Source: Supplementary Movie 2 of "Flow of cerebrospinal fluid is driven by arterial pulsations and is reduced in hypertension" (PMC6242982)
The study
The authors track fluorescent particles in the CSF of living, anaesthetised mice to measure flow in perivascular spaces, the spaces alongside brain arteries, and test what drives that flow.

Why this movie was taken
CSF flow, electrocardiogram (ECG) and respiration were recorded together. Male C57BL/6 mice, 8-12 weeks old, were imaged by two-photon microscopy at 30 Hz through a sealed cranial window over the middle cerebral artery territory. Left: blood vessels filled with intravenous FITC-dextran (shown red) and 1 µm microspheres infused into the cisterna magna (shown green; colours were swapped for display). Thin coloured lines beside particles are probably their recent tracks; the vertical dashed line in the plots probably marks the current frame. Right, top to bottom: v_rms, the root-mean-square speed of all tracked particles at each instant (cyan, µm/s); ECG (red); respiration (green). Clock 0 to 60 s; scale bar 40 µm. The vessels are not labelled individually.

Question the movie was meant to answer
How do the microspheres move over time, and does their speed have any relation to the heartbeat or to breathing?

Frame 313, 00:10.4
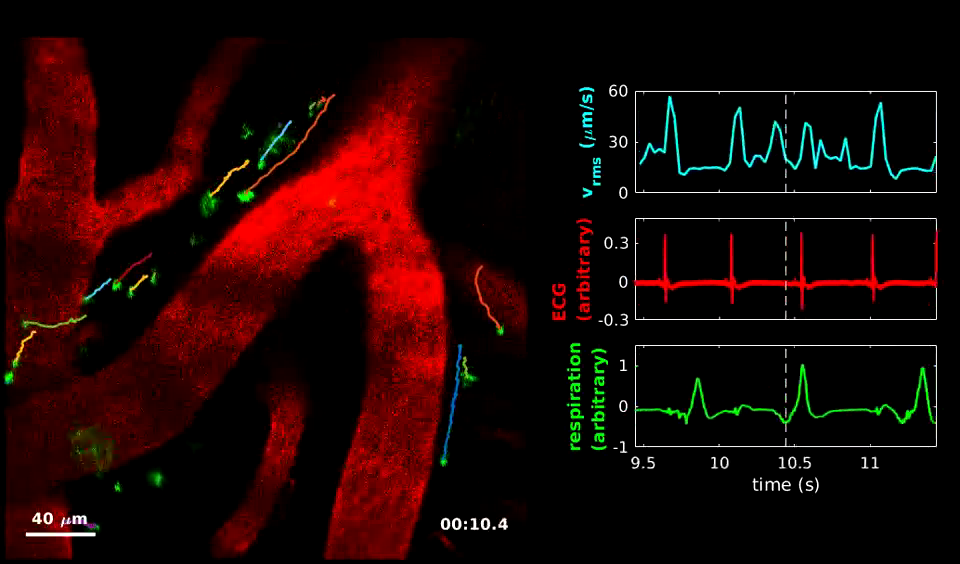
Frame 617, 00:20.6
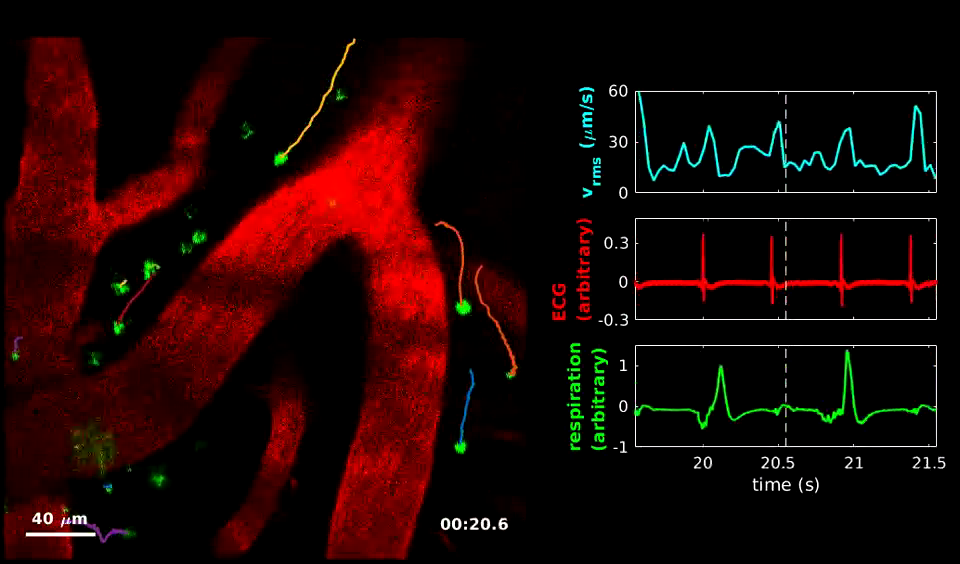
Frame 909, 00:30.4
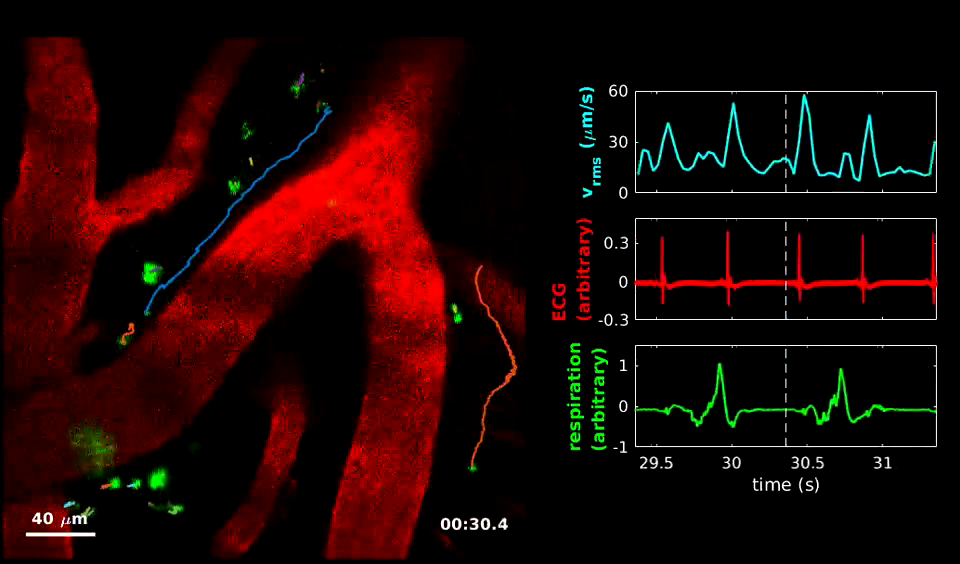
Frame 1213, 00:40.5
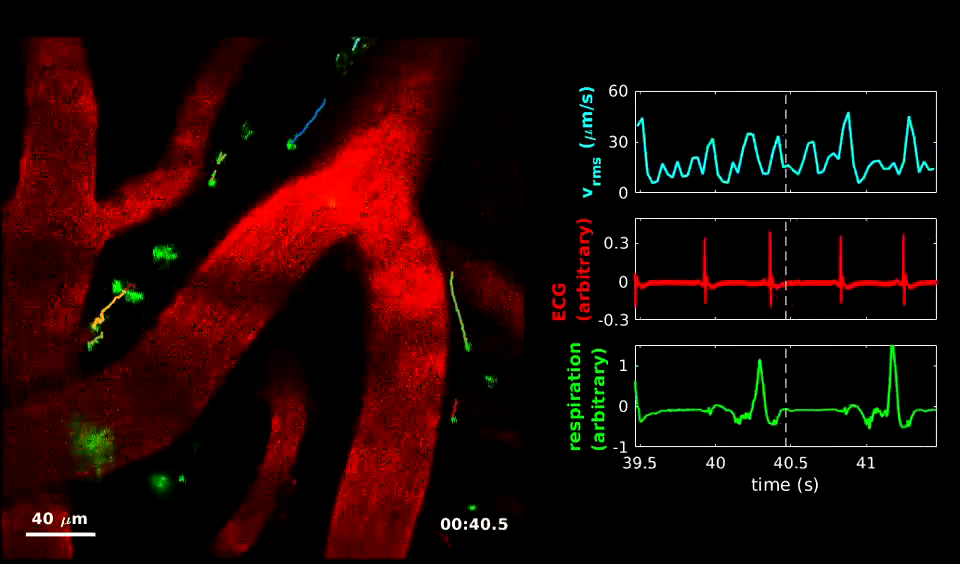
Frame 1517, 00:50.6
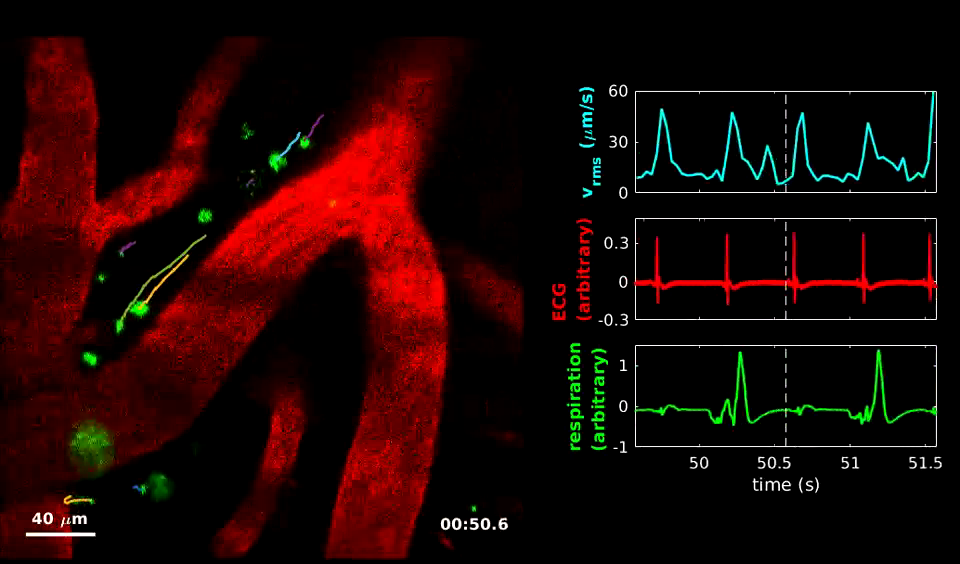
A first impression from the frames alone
A slow lane runs against the main stream, back toward the bifurcation crotch. Frames: several beads in succession drift toward the crotch while beads on the opposite flank of the same branch travel outward from the trunk. Their tracks recur at several times (for example around frames 670-930 and 1490-1640). Established: pial perivascular spaces can be separate lobes on the two sides of an artery. Inference: this could be a recirculation cell, a return path, a lobe fed from elsewhere, or open subarachnoid CSF that is not perivascular. Opposite net directions on two sides of one branch would complicate the picture of CSF simply running with the blood.

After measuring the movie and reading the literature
Reverse fluid lane under one artery branch
At one artery fork in one mouse, beads in the brain's fluid drift slowly back toward the fork on one side of a branch while beads on the other side drift outward; the authors already discussed this reverse flow after a reviewer spotted it in this movie.

No depth or pressure data exist here, so where this lane lies and what drives it remain untested.

Cerebrospinal fluid beside surface arteries of the mouse brain is usually described as running with the blood. The first reader saw beads under the left branch of this fork going the other way. That is correct. Of displaced tracks, 34 of 35 in the lower-left lane move toward the crotch, while 92 of 92 on the other flank of the same branch and 29 of 30 along the right branch move outward (map). These are track fragments; by eye a raw kymograph shows about 15 passages across the minute. A wider box that included stuck and blurred spots gave only 72%. Stuck beads stay within 0.3-0.6 um and drift is at most half a pixel, so this is flow. It is slow, about 5 um/s; near its end 2 of 10 tracks go backward, and beads stall before the crotch tip.

Beads first appear at the lower edge of the artery or enter over the crossing vessel at the left. I found no timing link with beads vanishing on the upper flank, but that test is weak. A closed eddy is unproven.

Within the beat, motion toward the crotch peaks at phase 0.64 and is near zero or slightly outward early after the R wave; on the upper flank, outward motion peaks at 0.13. Subtracting one stuck bead's motion leaves the lane's pattern. But this is not a general inversion: the right branch peaks at 0.93 and the exit over the vein at 0.35, and the lane's end has no clear phase. A mean set by pressure and a pulse set by wall expansion, as in a bifurcation model, would fit; it is inference.

The reverse flow itself is not new. Reviewer 2 pointed it out in this very movie, and the authors added a passage on reverse flow in 'only one bifurcation region of one experiment', citing daughters of different diameter. Fig. 1 plots what looks like this field, with tracks through the crotch. My rough widths of the daughters are similar, 43-54 and 41-50 um, a weak point against that cause if this is the case meant. Movie 3, the only other fork with beads, shows no reverse lane, and later bead work reports none.

The observation is confirmed, seen at one of two forks, and already in the source paper. Only the lane's timing within the beat was not found in print, from one lane in one mouse.

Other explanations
1) Authors' explanation, unequal perivascular pumping of the daughters (about 0.4 as driver): compatible with the reversed mean; against, they cite daughters of 'significantly different diameters', while rough chord widths here are 43-54 um left and 41-50 um right; the text does not name the experiment, and the same rough method gave a trunk of only 36 um, so the widths are weak evidence. 2) Recirculation, upper-flank beads crossing the artery (about 0.2): for, beads surface at the lower artery edge beside a blurred spot that grows; against, no preferred delay (max 8 hits, p 0.996; no positive control, so weak), and the supplement says very few particles cross above the artery. 3) Separate open subarachnoid or perivenous compartment (about 0.3): some beads enter across the crossing vessel; no depth data. 4) Tissue or focus drift as the cause of net motion (below 0.02): stuck beads exclude it. 5) Tracker or overlay artefact (below 0.03): raw kymograph and overlay agree.

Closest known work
Nearest: PMC6242982 (source, opened): same reverse flow, in text and review; what is left is only its timing in the beat. PMC7771676 (opened): bifurcation model; wall expansion pushes fluid out of both ends, slow at the fork, bidirectional without recirculation; net flow set by a static gradient. Same: outward systolic push plus a separate mean; differs: a model, no net reverse lane in the passages read. PMC11543763 (opened): asymmetric branching networks give directional flow; model. PMC7979157 (opened): no net flow opposite to blood flow; backflow fraction about 0.25. PMC6833335 (opened): review arguing for forward net flow. PMC10249285 (opened): cites forward or reverse net flow depending on wall phase. All opened as passages. PMC10351203, PMC8352970, PMC9259669: abstracts only.

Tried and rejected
Tissue or focal drift: rejected for net motion. Crossing from upper to lower flank by lag test: no support, weak test. Same lane in Movie 3: absent. First track table mixed in stuck and blurred spots. A general 'reverse lane is antiphase to forward flow' claim: withdrawn, because forward lanes peak at 0.93, 0.13 and 0.35. Not done: passage-by-passage phase count; full 30 Hz; tissue correction of the upper flank. The tracker's 9 px step limit (about 52 um/s) may lose fast systolic steps and could shift forward-lane phases; untested. The stuck-bead correction uses one bead, frames 1-550.

